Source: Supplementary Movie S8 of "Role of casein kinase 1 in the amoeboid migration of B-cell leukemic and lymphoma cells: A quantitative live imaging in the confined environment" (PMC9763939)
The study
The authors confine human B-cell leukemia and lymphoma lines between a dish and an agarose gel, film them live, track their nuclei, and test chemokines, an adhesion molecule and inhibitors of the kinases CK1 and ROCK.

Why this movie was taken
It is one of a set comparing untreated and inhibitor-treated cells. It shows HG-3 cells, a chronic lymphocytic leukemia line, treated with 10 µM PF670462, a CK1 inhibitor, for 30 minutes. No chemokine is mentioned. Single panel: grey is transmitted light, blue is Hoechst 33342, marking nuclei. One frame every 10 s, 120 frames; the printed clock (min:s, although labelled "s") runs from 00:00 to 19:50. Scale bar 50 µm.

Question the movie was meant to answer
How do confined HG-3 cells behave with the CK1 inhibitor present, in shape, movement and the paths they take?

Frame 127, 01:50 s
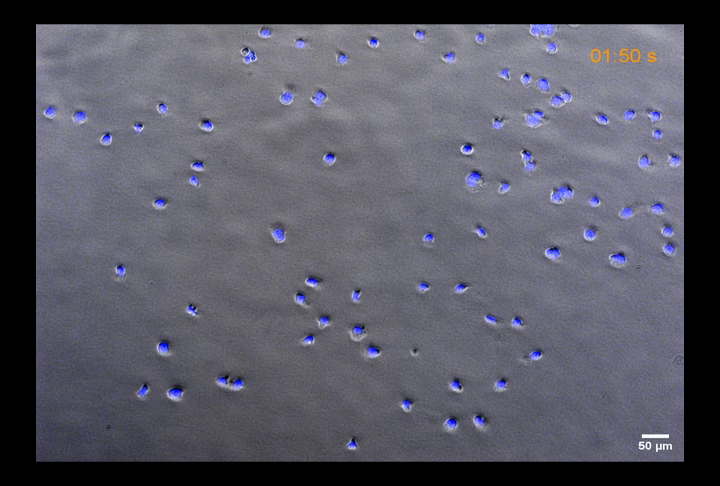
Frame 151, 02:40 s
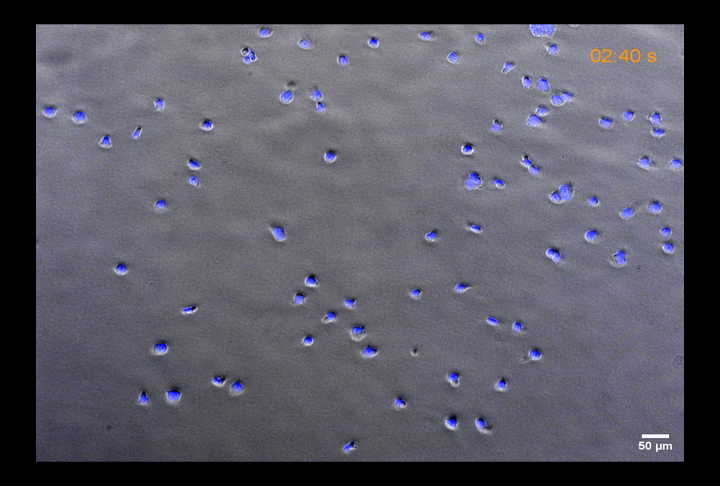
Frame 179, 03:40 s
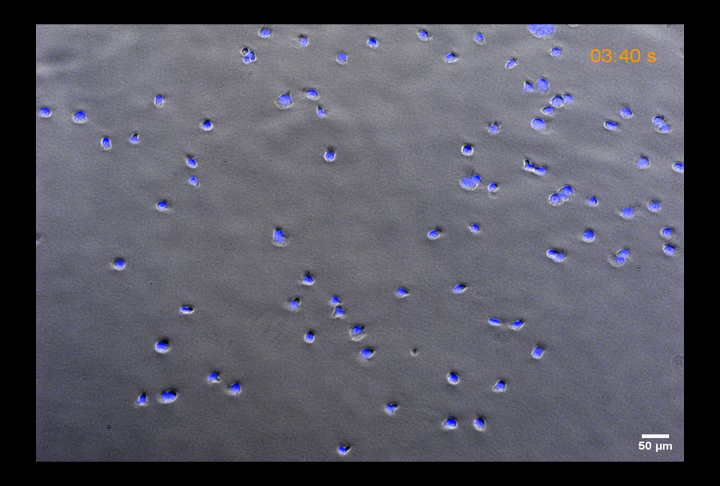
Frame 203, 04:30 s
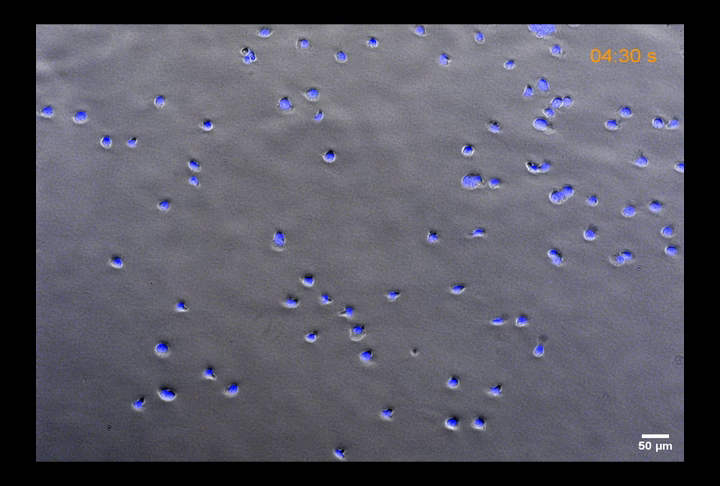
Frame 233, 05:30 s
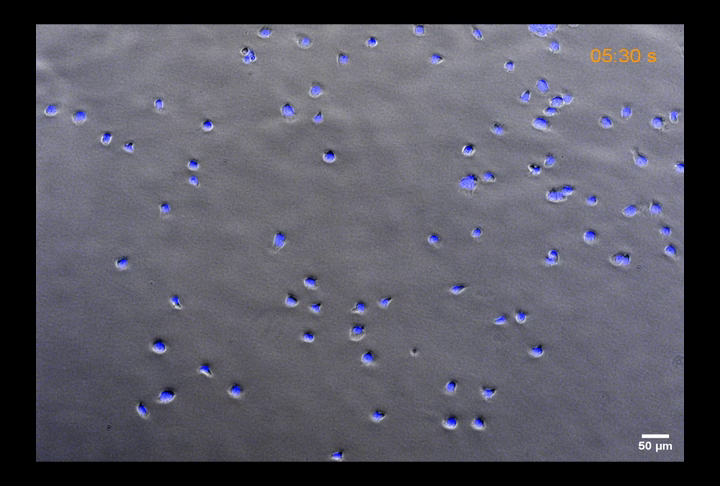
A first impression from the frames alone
One nearly stalled cell repeatedly extends and withdraws a process, possibly with a rhythm of about 2-3 minutes. The notes treat the lower-right processes as separate, undecided events. Followed across the sheets, most seem to belong to one cell. It shows a process toward the lower left at about 01:40-02:40, upward at 04:30-05:00, to the left at 07:20-07:50, probably a short one near 09:40, to the lower left at 11:50-12:00, and upward at 13:30-14:10. It is compact at about 03:20, 05:30, 08:20, 12:30 and 14:40. Its nucleus ends only about 30 µm from its start. Seen: the repeated episodes, their changing direction and the low net travel. Inferred: an excitable protrusion-contraction cycle that fires repeatedly but never stabilises a front, or an attached tail that is reloaded each time. Repeated polarity attempts without consolidation would be an informative CK1-inhibitor phenotype, if they are rarer in vehicle. The sheets sample time unevenly, so a true period is not established.

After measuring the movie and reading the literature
Stalled leukemia cells swing back and forth rhythmically
A nearly stationary leukemia cell that seemed to poke out arms in random directions was in fact swinging between two opposite ends about every four and a half minutes, and a minority of other cells of this line swing similarly, with the drug and also without it.

What could not be tested comes first: there is one movie per condition, no cytoskeletal reporter and no density-matched vehicle, so neither the cause of the rhythm nor a drug effect is established.

The first reader saw one nearly stalled HG-3 cell put out and withdraw processes in changing directions. All 120 time points confirm one and the same cell, with about 146 µm of nuclear path for 32 µm net. The directions are not arbitrary: in nine of nine episodes, read by eye, the process alternates between the lower-left or left side and the upper or upper-right side.

The nucleus shows the rhythm best. After detrending, 96% of its movement lies on one axis, with seven half-periods of 100-180 s, mean 134 s, a full cycle of about 270 s that shortens through the movie. Process asymmetry follows nuclear position (r=0.74) and is greatest near the turning points. Each process begins as a broad lobe on the side the nucleus is moving to and ends as a thin tail as it goes back. This looks like a front that forms, fails and is replaced at the opposite pole, not one attached tail. Stage motion is over ten times too small, and 3,200 simulated random walks never matched its regularity. Against it, process reach showed no rhythm and a spectral test of the first body measure failed (p=0.20).

Similar nuclear oscillation, above every null value, occurs in 11 of 63 tracks with the inhibitor, 4 of 132 with vehicle (three clearly regular), 4 of 82 with ROCK inhibitor (slow, few cycles) and 0 of 83 MEC-1 tracks with the same drug. The rhythm therefore does not need CK1 inhibition. Among slow cells it is commoner with the drug (11/38 against 4/46, p=0.02), but not significantly once cells are spaced (11/35 against 4/31, p=0.09; 8/28 against 1/12, p=0.23), and the crowded vehicle movie yields fewer long tracks. Process alternation was measured only in the one cell.

The source paper describes on-the-spot oscillation in MINO and MAVER-1 as a tracking confounder and reports lower persistence and polarity with this drug; in what I read it gives no period, pole alternation or HG-3 oscillators. Its Figure S2 could not be displayed. The nearest paper opened, on T cells, has a 100 s run cycle and an oscillating stop mode; alternation between two fronts at about 270 s is what remains. I judge it a real new case of a known kind, with mechanism unknown.

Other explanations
1. Random protrusion with no rhythm: random walks (4 x 800) never reached 0.75. But process reach shows no rhythm and the AR(1) tests are weak (p=0.025, 0.20), and the target was picked by the reader for repeated processes. Likelihood 0.05.
2. Stage jitter or mixed cells: drift is over ten times smaller; axes differ between cells; no contact in the target. Whether phases are independent between cells was not tested. Likelihood 0.02.
3. One attached tail reloaded each time (the reader's alternative): predicts one side only; 9 of 9 episodes alternate. Likelihood 0.05; two-sided adhesion 0.1.
4. Excitable front firing in new directions (the reader's main inference): repeated firing fits, changing directions does not, since they alternate on one axis. An excitable cycle with inhibition of the last-used side is compatible and not separable here.
5. Physical track or pocket under the agarose: gives one axis too; different axes in different cells do not exclude it. Likelihood 0.15.
6. A CK1-specific phenotype: 4/132 vehicle tracks exceed 0.6 (3 clearly regular), so not exclusive; an increased frequency is unproven.

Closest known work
Nearest opened: PMC9090490, mouse cytotoxic T cells in collagen. Same: periodic lymphocyte shape dynamics; a run mode cycling about every 100 s; a stop mode of oscillating centroid movement toward the uropod, with autocorrelation decay about 250 s. Differs: one uropod-defined axis, and in the passages read no alternation of fronts between two poles. Left as new: alternating two-pole reversal at about 270 s in a confined human CLL-line cell, plus the count of similar nuclear tracks with and without inhibitor.
PMC9763939 (source, opened): same assay, on-the-spot oscillation in other lines; no period, not described for HG-3 in what I read.
PMC8666840 (opened): Dictyostelium oscillatory mode with damped sinusoidal basal area; symmetric spreading, not pole alternation.
PMC7153896 (search result only): quasi-periodic pole-to-pole motion on microlanes; there the lane ends impose reversal.
PMC2808253 (search result only): nocodazole-treated T cells lose stable uropod and persistence; no rhythm mentioned in the opening text.
PMC10014943, PMC7380942 (search results only): Rac/Rho oscillation work.

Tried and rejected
Process length by segmented reach: no rhythm, relief shading makes the mask unstable; replaced by side-to-side texture asymmetry, a choice made after seeing the first result. AR(1) spectral null: p=0.025 nucleus, p=0.20 body offset; replaced by undetrended velocity autocorrelation with random-walk nulls. Score threshold 0.3 is inside the null tail (95% point 0.26-0.34) and 0.5 just inside the extreme null values (maximum 0.55), so counts now rest on 0.6. Some tracks >0.5 are unconvincing (DMSO k21, k105; PF k12), and within >0.6 DMSO k110 is irregular and PF k37, k35 and k51 are small (sd 1.5-1.9 µm). The all-track contrast (15/63 against 8/132, p=0.0007) is confounded by mobility and not used. MINO: too short. Not run: phase independence between cells, process alternation in other cells, MEC-1 vehicle, replicates.

